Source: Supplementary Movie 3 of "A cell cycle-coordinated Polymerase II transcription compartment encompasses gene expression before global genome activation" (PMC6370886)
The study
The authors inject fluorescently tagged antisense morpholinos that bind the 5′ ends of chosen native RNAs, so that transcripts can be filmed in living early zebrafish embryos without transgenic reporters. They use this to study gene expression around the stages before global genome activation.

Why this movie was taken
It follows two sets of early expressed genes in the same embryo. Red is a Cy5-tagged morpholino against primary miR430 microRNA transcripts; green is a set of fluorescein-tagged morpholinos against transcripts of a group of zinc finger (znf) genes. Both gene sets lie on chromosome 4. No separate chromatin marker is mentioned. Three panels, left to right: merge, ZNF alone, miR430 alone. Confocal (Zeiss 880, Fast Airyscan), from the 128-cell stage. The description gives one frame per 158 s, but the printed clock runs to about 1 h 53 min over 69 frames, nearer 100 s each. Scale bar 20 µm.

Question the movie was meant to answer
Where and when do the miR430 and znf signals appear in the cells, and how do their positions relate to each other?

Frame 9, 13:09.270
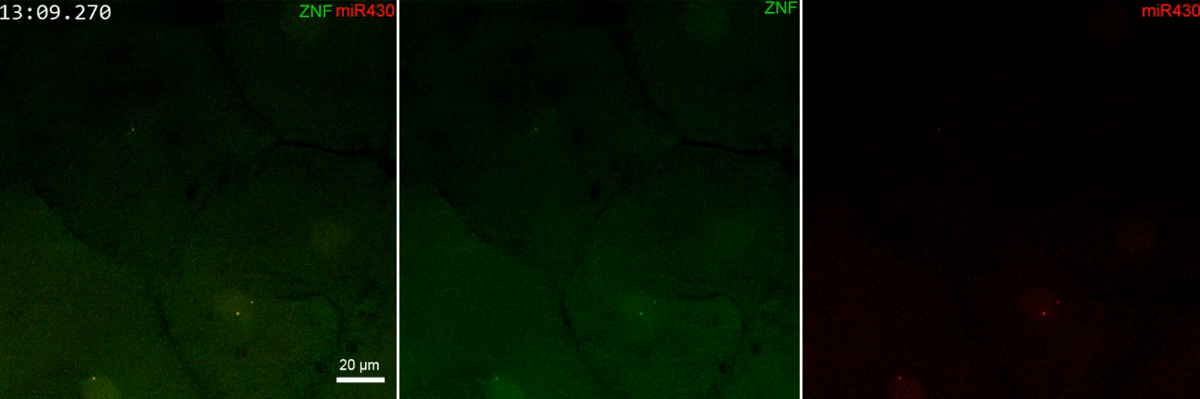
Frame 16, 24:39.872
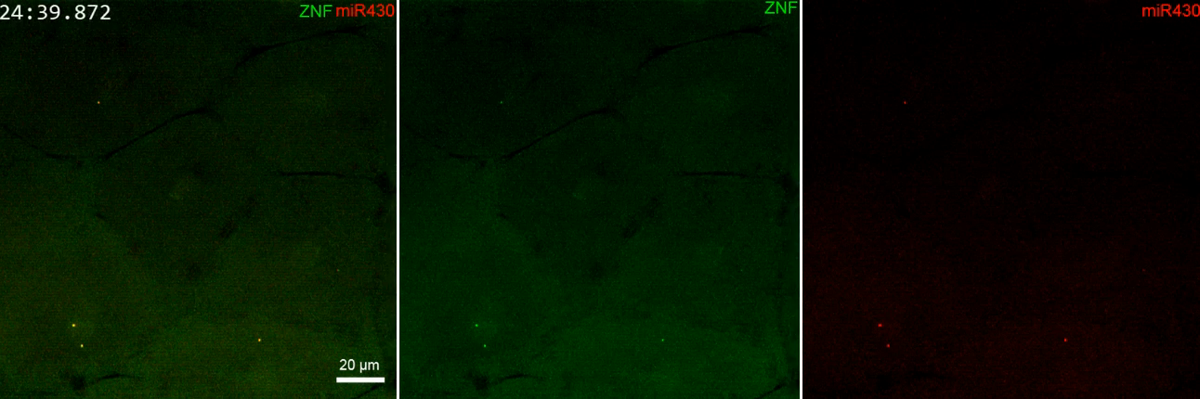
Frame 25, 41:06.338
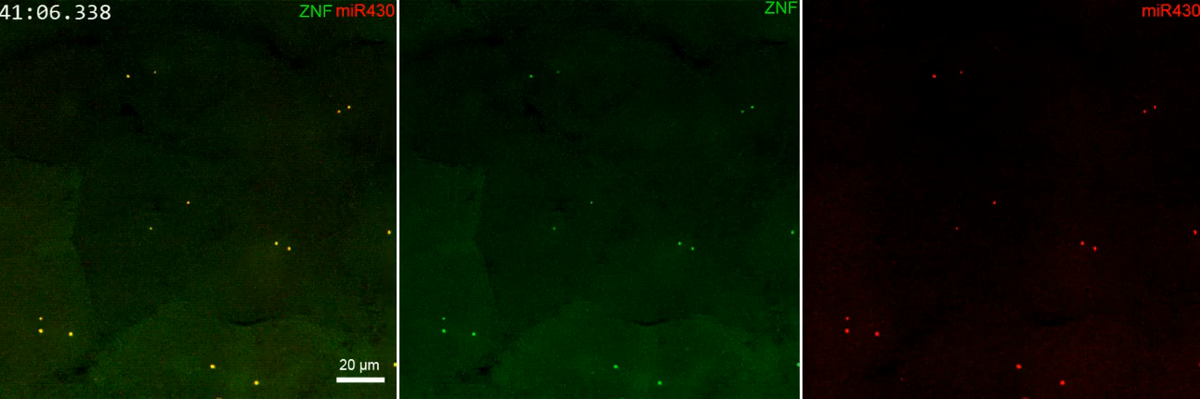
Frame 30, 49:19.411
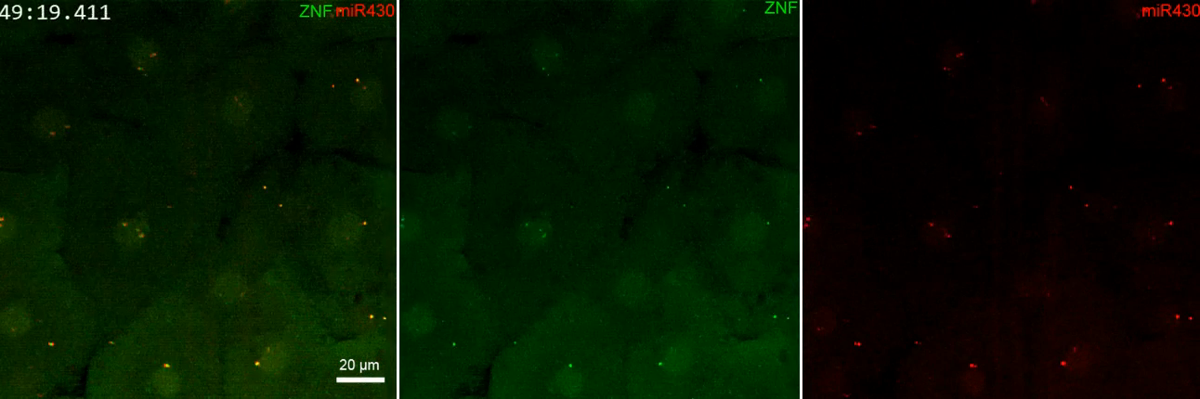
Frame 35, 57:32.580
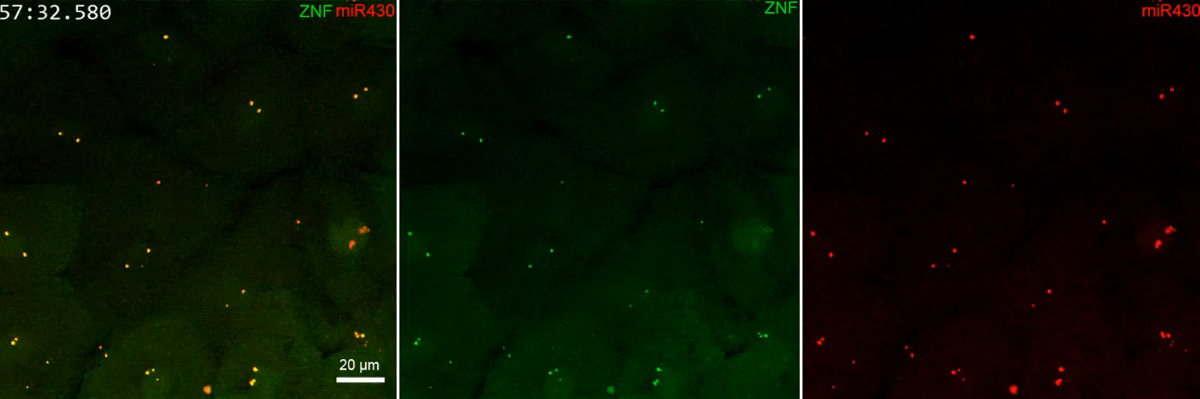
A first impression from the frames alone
Compact miR430/ZNF clusters outlive nuclear haze and are parted between daughters with anaphase-like timing, sometimes unequally. Frames show: dual-probe foci stay visible after nuclear haze is lost, then pairs move apart (the central pair from about 3-4 to 19 µm by frame 25; the slow cell's clusters from about 4 to near 30 µm by frames 41-42, shared two to one). A single early focus in the upper-left cell ends with only one daughter. Some clusters lie outside re-formed nuclei. Established: nascent RNA normally leaves its gene at mitosis, and replicated loci should go equally to both daughters. Inference: released RNA assemblies are carried by spindle forces or trapped near separating chromosomes, so sister cells could inherit unequal amounts of the first zygotic RNA. Dual-probe aggregates or unresolved chromosomal loci are the main alternatives.

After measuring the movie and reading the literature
Early RNA clusters leave chromosomes during cell division
In early zebrafish embryos, some clumps of the first newly made RNA come off the chromosomes when a cell divides, move away from them before they separate, and can last into the daughter cells; whether daughters get unequal amounts is not settled.

Three tests that matter could not be run: no spindle was filmed, no chromatin marker accompanies the two-probe movie, and no morpholino-free embryo is available. One test came out against the transport idea. What follows is therefore about release, not mechanism.

In the main movie, foci positive for miR430 and znf probes outlasted the mother nucleus and separated in four of four multi-focus cells measured. The central pair went from about 3 µm at frame 22 to 19.6 µm at frame 25, and old foci could be seen outside a re-formed nucleus. A fifth pair stayed together and was not resolved. Unequal sharing is weaker than the first reader thought. Two cells went 1:1, one of them with unequal brightness. The lower-left cell went 2:1, but a fourth, older focus may make it 2:2. The slow cell went 2:1, though its foci fuse or blend on the way. The dim upper-left focus is near the detection limit.

Movie 1 shows chromatin, with the miR430 probe only. Among 89 metaphase-like cells with foci, 44 had at least one focus more than 1 µm off chromatin and 21 more than 3 µm. Against any universal claim, 207 of 275 focus-frames lay on or next to chromatin in projection. While the plate was present, foci moved away from it in 48 links and toward it in 12; by cell, 26 outward and 4 inward of 38. So foci do leave chromosomes before anaphase in many cells. But those already off chromatin in both frames moved outward in seven and inward in three of eleven, which is not significant. Off-plate foci lean toward the spindle axis (mean 58° against 45°; p between 0.00015 and 0.014). That lean fits transport, or foci left at the old nuclear edge as chromosomes gather. Two off-plate foci lay on one side in five of nine plates and four of six, too few to establish random sorting.

Probe aggregates are unlikely: sense, mismatch, triptolide and α-amanitin embryos lack foci, as does the znf mismatch control. Stabilisation of RNA by the morpholino remains open.

The paper reports signal into metaphase and suggests M-phase transcription or retention at the transcription site, with an example at chromatin. In the text passages and figures read, detachment and passage to daughters are not described. The nearest later study opened excludes frames after nuclear envelope breakdown. The new part is the measured detachment in about half of plate cells in one embryo, and survival into the next cycle in another. RNA FISH without morpholino, with DNA and tubulin labels, would decide it.

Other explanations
1) Foci stay on chr4 chromatin (0.12 as the general account; very likely true of some foci). For: 207 of 275 focus-frames on or near chromatin, Suppl. Fig. 2e. Against: foci 6-9 µm from the plate centre before anaphase, sometimes all on one side; bright foci did not visibly double in the main movie.
2) Probe aggregates unrelated to transcription (0.03). Against: Fig. 1b,c, sense, mismatch, triptolide and α-amanitin embryos show no foci; znf mismatch control, Fig. 5f. These controls were not filmed through mitosis.
3) Morpholino-stabilised or clumped RNA (0.3, compatible with release): release real, but lifetime and compactness exaggerated. Not excluded.
4) Passive exclusion (0.45 as the cause of position): foci remain near the old nuclear edge while chromosomes congress, then cytokinesis parts them. For: most outward shift occurs on leaving chromatin; no significant drift once off (7 vs 3 of 11); plate narrowing would itself make foci end up off chromatin. Against: spindle-axis bias and a few individual tracks that keep moving.
5) Missed, fused or out-of-focus foci producing apparent unequal shares (serious: lower-left fourth focus, slow-cell fusion, dim upper-left focus).

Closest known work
Nearest opened: PMC6370886 (source). Same probes and embryos, persistence into metaphase; interprets possible retention at the transcription site. Left as new: measured detachment from H2B in 44 of 89 plate cells of its own Movie 1, and foci lasting into the next cycle in Movie 3.
PMC11021188 (opened, keyword passages): miR430 bodies with MOVIE and RNAPII-Ser2P; frames after nuclear envelope disassembly not analysed.
PMC6803375 (opened, keyword passages): RNAPII Ser2ph and miR-430 foci in interphase; little RNAPII Ser2ph on mitotic chromosomes; RNA fate not given in the passages read.
Not opened (abstract openings only): PMC13561874, human intron-retained RNAs at speckle edges resolve in mitosis, same idea of mitotic release; PMC10312921, miR-31 and targets on sea urchin spindles; PMC4301066, bird subtelomeric repeat RNA through mitosis.
Later miR-430 transcription-body work recalled from memory was searched for and not found in the index; untested.

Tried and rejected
General 'all foci leave chromatin': rejected, 207 of 275 focus-frames on or within 1 µm. General 'foci remain on chromatin': rejected, 44 of 89 plate cells. Continued poleward travel after release: tested, not significant (7 out, 3 in of 11, p=0.34). The hand-picked tracks of a check are illustrations only; two foci there did not move away, and plate or spot detection failed at several late frames, so fate after anaphase in Movie 1 is unmeasured and many foci fade there. Unequal share in the lower-left cell: weakened by a fourth focus. Panel misregistration: same offset in both channels. Repeated frames: none. Loose plate filter included interphase nuclei; stricter filters weakened but kept the angular bias, and the final set still has some overlaps. Foci linked between frames and angle events are not fully independent. NOT RUN because the data do not allow it: spindle marker, RNA FISH without morpholino, full volumes, two probes with H2B.

